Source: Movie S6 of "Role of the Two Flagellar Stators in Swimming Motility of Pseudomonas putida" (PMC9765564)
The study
The soil bacterium P. putida carries a tuft of flagella at one cell pole, and two stators, MotAB and MotCD, can power their rotation. The authors delete one or both stators and compare swimming in liquid, in more viscous liquid and in semisolid agar, a fluid-filled porous meshwork.

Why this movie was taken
It is part of long recordings of single cells in the agar, made to follow cells that get stuck in the meshwork. It shows one trapped cell of the ΔmotCD mutant, which has only MotAB; a similar recording of a wild-type cell is the comparison. Single panel, greyscale, apparently phase contrast (cells appear dark on grey), no fluorescent marker. One frame was taken every 20 s; the file appears to contain each image about twice (849 frames). No clock or scale bar is seen in the frames checked. The agar concentration for this clip is not stated (0.25% and 0.3% were used in the study).

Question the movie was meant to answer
What does a trapped ΔmotCD cell do over time, and do it and any daughter cells stay in place or move away?

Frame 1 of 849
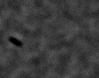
The system is a single *Pseudomonas putida* cell held in agar, a fluid-filled mesh whose pores are, for a swimmer, a maze of passages and dead ends. The cell carries a tuft of helical flagella at one pole, each turned by a rotary motor in the envelope. Stators anchored around each rotor pass ions down their gradient into the cell and convert that flow into torque. *P. putida* normally has two stator types, MotAB and MotCD; this mutant has only MotAB. From other work, the tuft can push, pull or wrap around the body, and changing mode or rotation direction lets a cell back out of a dead end. The experiment asks whether a trapped cell with MotAB alone frees itself, or stays and grows, and where any daughters go.

At the start, one short, straight rod with no resolvable constriction lies alone, so division is not visibly under way. The neighbouring mesh, including the enlarged region, holds no other distinct cell; its faint mottling is probably agar texture or out-of-focus material. The flagella are too thin to see here, so one still image cannot show whether the motors are turning. That the cell is trapped comes from the study description, and the following frames must test it.

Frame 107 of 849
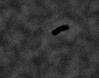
The cell first moves, then lodges and switches from travelling to growing in place. Within the first 20 seconds the first position empties and a rod of similar size appears about three body lengths away, turned by roughly 45 degrees, while the agar texture stays put, so this is not stage drift. It is probably the same cell swimming on MotAB power, although the path falls between two images and a swap of cells cannot be excluded. In other recordings, *P. putida* runs through agar are broken by stops that last only seconds on average, often ended by a reversal [PMC12205082]; this stop is already far longer.

For the next 17 minutes the rod stays there and lengthens by roughly 40%, a doubling time of just over half an hour, so it is alive and still making envelope. In other rod-shaped bacteria, new wall is inserted along the cylinder, guided by MreB. Here one end barely shifts while the other advances, so the mesh probably holds that end. A slight bend develops and may reflect growth against agar fibres. No clear septum is visible, and whether the unseen flagella still turn remains unknown.

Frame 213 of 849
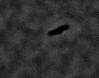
The trapped cell grows for about ten more minutes, then its two halves fall out of line in one quick step, probably because it is dividing. It first lengthens by nearly 30%. At about 24 minutes it loses its bend within 20 seconds, and it is the end that had stayed put that now shifts outward, so whatever held that end probably gave way.

At about 28 minutes, again within 20 seconds, the straight rod develops a step near its middle and its overall span shrinks by nearly a tenth. The step persists, while the span recovers only slightly by the end. A living rod does not lose length this fast, so two daughters have probably slipped partly past each other, which would also hide continued growth. In other rods, FtsZ guides septum building at midcell; splitting the septum lets daughters shift or hinge. No gap is visible, so separation is unproven, and buckling against the agar or a tilt out of focus could look similar.

Neither half has swum off. MotAB may still be turning the flagella, but it has produced no visible escape.

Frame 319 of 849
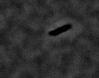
The trapped cell, or more likely a still-touching pair of daughters, stays in place for about 18 more minutes. The step at midcell softens within about six minutes and the outline becomes nearly straight. Two daughters settling one partly above the other would fit, as would a single rod that buckled and then relaxed or tilted.

From about 43 minutes a pale slit runs lengthwise along the middle, and it fades by the end. It could be a narrow gap between daughters lying partly alongside each other, but the body is nowhere near two cells wide and no cross-septum shows. The surrounding halo brightens and stays bright after the slit has gone, so a focus change alone explains it poorly.

The span grows by less than a tenth and the visible body hardly enlarges, although the early growth rate predicts much more. Daughters overlapping in depth would hide growth, whereas in a single cell this would mean elongation had slowed.

At about 43 minutes a separate short rod appears in a single image a few body lengths away. The trapped body keeps its length and outline through it, so this is probably a passing swimmer. MotAB, even if turning the unseen flagella, still frees nothing here.

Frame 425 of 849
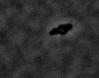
The trapped cell has most likely become two daughters, growing past each other inside the same pocket. Over about 18 minutes the outer ends hardly move, while the middle widens by roughly half. A shoulder appears on one side after about five minutes and a bulge on the opposite side a few minutes later; by the end a pale gap separates two overlapping arms. Rods normally elongate at constant width, so this is better explained by offset daughters than by one swelling cell, and it supports the earlier division reading, although a tightly buckled single cell is not fully excluded.

The agar probably resists outward growth, so elongation pushes the inner, newly made poles alongside each other. This would explain the stalled span without stalled growth. *E. coli* sisters on agar slide side by side in the same way, even without MotA, so flagellar rotation is not needed for it [PMC2818839].

Neither daughter leaves. In other polar flagellates, one daughter inherits the old flagellated pole and the other must build new flagella, but here neither flagella nor motor activity can be seen.

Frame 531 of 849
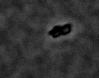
The trapped group keeps growing, but the daughters now pack side by side instead of extending the chain. Over about 18 minutes its length barely changes while it broadens toward both ends. The bulge on the lower flank moves toward the nearer outer pole, mostly in a single jump of 20 seconds or less at about 78 minutes, and becomes a blunt tip beside that pole. One daughter has probably slid along its sister or rolled around it. This strengthens the two-cell reading and makes a single buckled rod unlikely.

The single central gap then gives way to two, separated by a dark bridge, and a notch forms in the upper flank. A second division or buckling of the daughters could cause this, but individual septa are unresolved, and focus changes can create pale centres, so I would not count cells.

Growth pressed against agar and neighbours can explain the slow broadening. The jump is too fast for growth itself: probably growth stored bending stress until a contact slipped, although a brief flagellar push is possible. No cell leaves: biomass increases, but MotAB produces no visible escape.

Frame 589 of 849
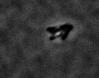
The trapped group is probably finishing a second round of division, as the daughters' own halves come apart in two quick steps. For about three minutes little changes. Then, within about a minute at 91 to 92 minutes, a lower pole juts out at one end, the upper outer pole lifts away from it and a pale gap opens between them. Three minutes later, within a single 20-second interval, the lower strand breaks its line near the middle. Its far half swings outward around the opposite end of the group and stays splayed, while the other half barely moves.

Growth alone cannot move a cell this fast. More likely, a weakened septum or contact gave way and released bending stress stored between siblings and agar. Fast snapping separation is known from Gram-positive Actinobacteria, but a survey did not find it in Proteobacteria, the group that includes *P. putida* [PMC4999543], so a slip of cells already separating fits better than a true snap. A brief flagellar push is possible, but the arm does not travel on. The notch in the upper strand now deepens too, so four cells are likely, which favours division over buckling as its cause, though the septa remain unresolved.

The cells still touch or nearly touch, and none swims away.

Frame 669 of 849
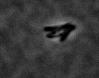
The trapped group goes on growing as a small branching microcolony. Over about 13 minutes its long axis increases by roughly a sixth, because the outer poles advance at both ends, and the splayed arm lengthens modestly. Growth pushing cells apart now extends the group, where earlier it mostly broadened it, so the local mesh probably yields or has open space there.

The arm holds its angle throughout. That fits a lasting change after septum splitting better than a brief flagellar push, although a jammed cell could also stay put.

In the last two minutes the inner cells shift faster: the pale gap narrows, and the short lower cell looks longer and joins a darker strand, mostly within 20 seconds. A cell tilting into focus is likelier than such sudden elongation. The upper notch has also become shallower, so I leaned on it too much as evidence of division; four cells remain plausible, not counted.

At about 100 minutes a blurred dark body appears in one image at the margin, while the group keeps its form before and after, so it is probably a passing swimmer. No cell visibly leaves: growth continues, with no visible escape powered by MotAB.

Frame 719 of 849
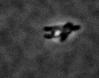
The trapped group opens out in about eight minutes as its members slide and pivot apart. One end pole advances past the base of the splayed arm, mostly in the first two to three minutes, then slows, while the lower cell at the other end moves outward. Over the whole interval the group lengthens by about 17%, which growth at the early rod's rate could supply. The early burst is too fast for that: about a tenth in two minutes, partly within 20 seconds. Probably growth pressure made cells slip past one another into open pore space.

The upper strand thins at its notch and a pale area opens beside the arm's base, so the notch again supports separate cells, though septa remain unresolved. The widening central gap turns very bright, perhaps from overlapping halos or a cell tilting out of focus.

At about 116 minutes a separate rod appears a few body lengths away, lies about one body length farther off 20 seconds later, and is then gone. The group keeps its form throughout, so it is probably a passing swimmer, not an escaping daughter. If it belongs to this mutant, MotAB can drive swimming nearby, yet the trapped cells stay put.

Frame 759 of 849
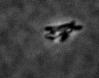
The trapped group rearranges in abrupt steps over nearly seven minutes, probably because its cells release bending stress as contacts give way. For a little over a minute little moves. Then, within 20 seconds at about 121 minutes, the lower end cell turns thin and pale and the very bright central spot shrinks and dims. These changes coincide, so a cell at that end has probably shifted or tilted out of focus, taking its halo with it.

About a minute later, again within 20 seconds, the rounded hump above the splayed arm becomes a straight, slanted rod whose pole juts out beside the leading end cell. Growth cannot do this so fast. A buckled or tilted cell has probably straightened or swung into the focal plane, then stayed there, as the arm did earlier. A brief flagellar push is also possible at 20-second sampling.

Two to three minutes later the dark bridge to the lower cell parts and a pale gap opens at the arm's base, which strengthens the case for separate cells, though septa remain unresolved.

The group's length barely grows, and no cell swims off: loosened contacts have not given a visible escape.

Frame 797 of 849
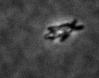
The trapped group grows slowly for about five minutes, then shifts abruptly at the end opposite the splayed arm. During the slow phase, the leading end pole and the slanted rod beside it edge outward a little, while the arm stays at the same side of the group. Then, within 20 seconds at about 132 minutes, the outer pole of the upper end cell draws inward and the cell looks thinner. Growth cannot pull a pole back, so this cell has probably tilted or slid as its contacts slipped. A brief flagellar tug is also possible, but it has not carried the cell away.

The central gap was already brightening and now flares, while a pale pocket opens between the upper and lower end cells. This fits cells tilting apart, although overlapping halos can exaggerate the gaps. The lower cell's outer tip darkens again, which supports my earlier reading that it had tilted out of focus.

All visible members remain in the cluster, so growth and rearrangement continue with no escape powered by MotAB.

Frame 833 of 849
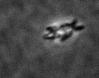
The trapped microcolony keeps rearranging over these six minutes, its cells pushed apart without any being released. Early on, within about a minute, the link between the upper end cell and the arched cell beside it fades, and the break persists. These are therefore probably separate cells whose poles have slid or tilted apart, although a thin contact out of focus is possible.

The slower changes fit growth pressure. The end poles creep outward and the group lengthens by only about 3%, less than the early rod's growth rate would give, so much of the growth is probably hidden in depth or slowed. The splayed arm pivots by roughly 15 degrees toward the group's long axis, keeping its outer tip almost fixed while its inner end reaches toward the leading cell. It also becomes thinner and paler and looks slightly longer, by no more than growth could give, so it is probably turning within the crowd and partly out of focus.

The upper end cell darkens and partly regains its reach, which favours a tilt over a lasting retreat in the previous interval. Nothing shows sustained propulsion: MotAB still yields no visible escape, while growth continues to reshape the group.

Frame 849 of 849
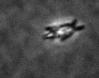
The trapped microcolony ends the recording still confined, its cells making one last small adjustment. For well over two minutes little changes. Then, within the final 20 seconds, the arched upper cell flattens, and the splayed arm looks slightly thinner and longer while its outer tip holds. Growth cannot act so fast, so probably cells tilted or slipped as a contact gave way. The group's overall length barely changes.

Over about 2 h 20 min, then, the presumed founder moved early, lodged, grew and probably divided at least twice, with no visible departure; the cell count remains uncertain. Trapping therefore did not stop growth, but MotAB alone gave no sustained escape. In the companion wild-type recording, a trapped cell also stays and lengthens, but it constricts at midcell and, soon after its halves part, both are gone. In *P. aeruginosa*, deleting MotCD abolishes swarming [PMC11005332] and MotAB stators detach from the motor under very high load [PMC11633141], so trapped cells here may lose torque. Yet *P. putida* without MotCD still runs through agar about as far per run as the wild type [PMC12205082], so any deficit may matter only when cells are jammed. Unpowered flagella in new daughters or a closed pocket would look the same, and one cell per strain cannot separate the stator's effect from the trap's.

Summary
Each *P. putida* cell swims with a polar tuft of flagella driven by ion-powered motors, and this mutant has only MotAB stators. Within the first 20 seconds the presumed founder moved about three body lengths, probably by swimming, then lodged in the agar. It lengthened by roughly 40% by 18 min and nearly 30% more by about 28 min, a doubling time of just over half an hour. At 28 min its halves fell out of line within 20 s, probably an early sign of division. From 53 to 88 min two probable daughters grew past each other within one pocket, broadening the group more than lengthening it. At about 92 min one end of the group opened, and at about 95.5 min one strand broke its line within 20 s and its far half splayed outward, most likely during a second round of division. The group then grew into a branched microcolony, with slow spreading broken by slips or tilts, the sharpest completed within 20 s, until the end at about 141 min. Growth pressure, agar resistance and sister contacts can explain these movements. Flagella and septa were never resolved.

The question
After lodging, the ΔmotCD cell stays, grows and probably divides at least twice, and no daughter visibly leaves. The elongated body (frame 319), the splayed group (589) and the branched microcolony (759, 849) all occupy the same place. Only the early displacement, between frames 1 and 3, suggests swimming before the lasting trap; a cell swap there is not excluded. Other rods or dark bodies appear briefly at frames 259, 603 and 699–701; they were probably passing swimmers, because the trapped body kept its form each time.

The companion wild-type recording (Movie S5) differs. Its trapped cell also arrives early, stays and lengthens, but it shows a clear midcell constriction; its halves part near frame 280, and both have left by about frame 300, roughly 15 minutes at the stated 50-s interval.

The movie answers clearly that the group stays, but only partly what each cell does, since the count is uncertain and escape out of focus could be missed. The contrast with the wild type fits a role for MotCD in leaving a trap, but one cell per strain, in different pockets, cannot show why they stay: that needs repeated cells.

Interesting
1. The splaying at about 95.5 min was complete within 20 s, far too fast for growth. Siblings under bending stress probably slipped as a contact or septum gave way (moderate confidence); true snapping division is known from Actinobacteria but was not found in surveyed Proteobacteria [PMC4999543], and a flagellar push is the alternative. Faster imaging with a membrane dye and labelled flagella, plus a ΔmotAB ΔmotCD strain, would separate them: stress release should persist without stators.

2. Daughters stayed in contact even when open space seemed to appear, whereas the wild-type daughters left. MotAB may not deliver enough torque when cells are jammed: in *P. aeruginosa*, MotAB stators detach under very high load [PMC11633141]. But *P. putida* without MotCD runs through agar about as far per run as the wild type [PMC12205082], so the pocket may simply confine these cells, or surface adhesins such as LapA may hold them (low confidence). Test a ΔlapA derivative, and cut the agar open beside a cluster to see whether cells disperse. Labelled flagella would show whether the daughters' motors turn.

3. Early elongation implies a doubling time of just over half an hour, yet the visible area increases much less than that predicts after about 28 min. In *P. putida* microcolonies on agar, growth pressure is reported to slow growth and make cells overlap [PMC10667634], so both may occur here (low to moderate confidence). Three-dimensional imaging of cytoplasmic GFP across agar concentrations would measure true volume.

